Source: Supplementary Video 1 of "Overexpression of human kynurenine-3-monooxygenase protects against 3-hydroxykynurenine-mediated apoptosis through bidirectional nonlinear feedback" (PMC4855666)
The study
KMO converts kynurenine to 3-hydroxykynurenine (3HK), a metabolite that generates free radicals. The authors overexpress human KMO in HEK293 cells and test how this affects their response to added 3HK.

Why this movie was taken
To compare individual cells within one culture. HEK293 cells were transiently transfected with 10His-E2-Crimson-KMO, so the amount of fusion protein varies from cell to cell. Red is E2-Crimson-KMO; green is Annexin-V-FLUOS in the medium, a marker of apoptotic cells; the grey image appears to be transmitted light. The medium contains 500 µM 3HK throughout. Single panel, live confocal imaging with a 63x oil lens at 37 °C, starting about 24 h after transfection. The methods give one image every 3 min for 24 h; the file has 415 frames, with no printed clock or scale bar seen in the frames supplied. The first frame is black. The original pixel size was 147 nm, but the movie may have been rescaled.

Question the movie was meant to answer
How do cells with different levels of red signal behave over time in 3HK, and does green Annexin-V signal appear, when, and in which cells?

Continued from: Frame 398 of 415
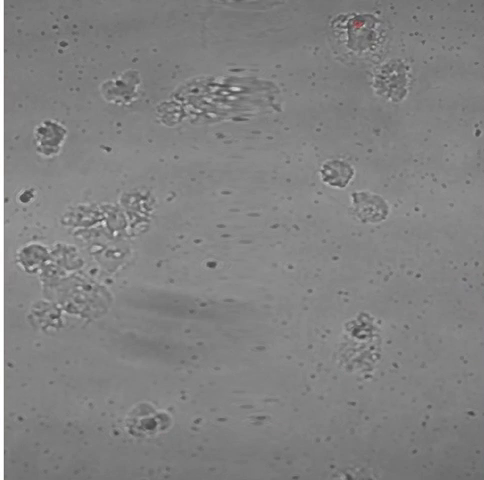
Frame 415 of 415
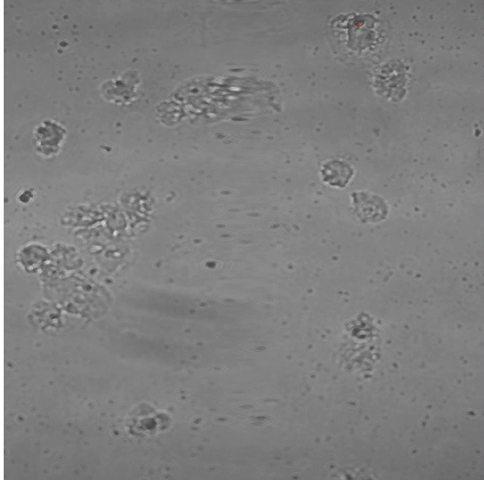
The culture is now inert: over the last 51 minutes or so, no remnant blebs, swells, breaks up or drifts, and even the small particles between them keep their places. Earlier, detached bodies were carried around by the medium, so this stillness suggests that everything is now stuck down or held in a very thin film, which strengthens the drying interpretation without proving complete dryness.

Annexin-V does not return anywhere, so its abrupt loss was not a brief focus change; it cannot mean that phosphatidylserine went back to the inner leaflet of dead membranes. The last visible KMO spot, in the large early-dying cell, dims gradually while the cell's outline stays the same. Photobleaching of E2-Crimson is more likely than refocusing or active turnover.

The usable evidence therefore ends before the drying front. In this small field, KMO-rich cells exposed phosphatidylserine later than several KMO-negative cells, but the last negative cell outlasted them all, so a delay is possible and lasting protection was not seen.

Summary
HEK293 cells carrying different amounts of KMO share medium containing 3HK, a metabolite that autoxidises to generate oxidants. The culture shows apoptosis followed by secondary necrosis, although without an untreated control the movie cannot assign the deaths to 3HK. Two cells already bind Annexin-V in the first visible frame. Over the first hour several others contract and bleb, and some temporarily recover. From about 2.2-3 h (frames 44-59), KMO-negative cells expose phosphatidylserine; two burst at about 4.5 h (frames 90-92) and are then labelled throughout. The two KMO-rich cells and the lower KMO-modest cell begin to bind Annexin-V at about 6.4 h (frames 126-128). Most ballooning and collapse falls between about 7 and 12 h, reaching the lower-right KMO-negative cell at frame 233. Remnants then disintegrate, while Annexin-V falls and later rises across the whole field, probably in part through focus drift. From about 19.5 h a front, probably drying medium, crosses the field; by 19.9 h (frame 398) nearly all marker signal is gone. Nothing recovers by 20.7 h.

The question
The movie answers this partly. Annexin-V appears in cells at every clearly visible KMO level, but not in order of dose. One KMO-modest cell and one KMO-negative cell are labelled at frame 2. Several KMO-negative cells follow at frames 44-86, and one shows only a local, fading spot from frame 32. Both KMO-rich cells remain unlabelled at frame 112 and begin to label around frames 126-128. Other KMO-negative cells label broadly later still (frames 147-174), and the last one wholly in view at frame 222. High KMO may therefore delay phosphatidylserine exposure, but lasting protection is not seen. With few KMO-positive cells, no visible control and unreliable signal late on, the movie cannot establish that KMO changes tolerance.

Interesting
First, blebbing began hours before phosphatidylserine exposure in some cells. The lower KMO-modest cell blebbed from about frame 7, smoothed by frame 44 and labelled only at about frame 127. Early oxidative injury may disturb the actin cortex reversibly. I am confident of the sequence, not the cause; caspase-3 and actin reporters, with ROCK or caspase inhibitors, would test it.

Second, E2-Crimson-KMO evenly filled the brightest cell and its bleb, and a small bleb on the right-hand cell, yet the right-hand remnant later kept a shell around a clear centre. Overexpression may exceed mitochondrial targeting, or cleavage may free the tag. My confidence is moderate; mitochondrial co-labelling, fractionation and blots for intact fusion would distinguish these.

Third, the time from labelling to collapse varied from about half an hour in the last KMO-negative cell to about four hours in the spindle-shaped one. The lower KMO-modest cell (about 2.5 h) and the right-hand KMO-rich cell (about 3.4 h) fall inside that range, and the large early-dying cell showed no clear collapse before frame 240. Regulated rupture through NINJ1, which also acts in lysis after apoptosis (PMC9754625), or differing osmotic load could explain this. The variation is clear, the mechanism a guess; propidium iodide, osmoprotectants, glycine and NINJ1 knockout would test it.

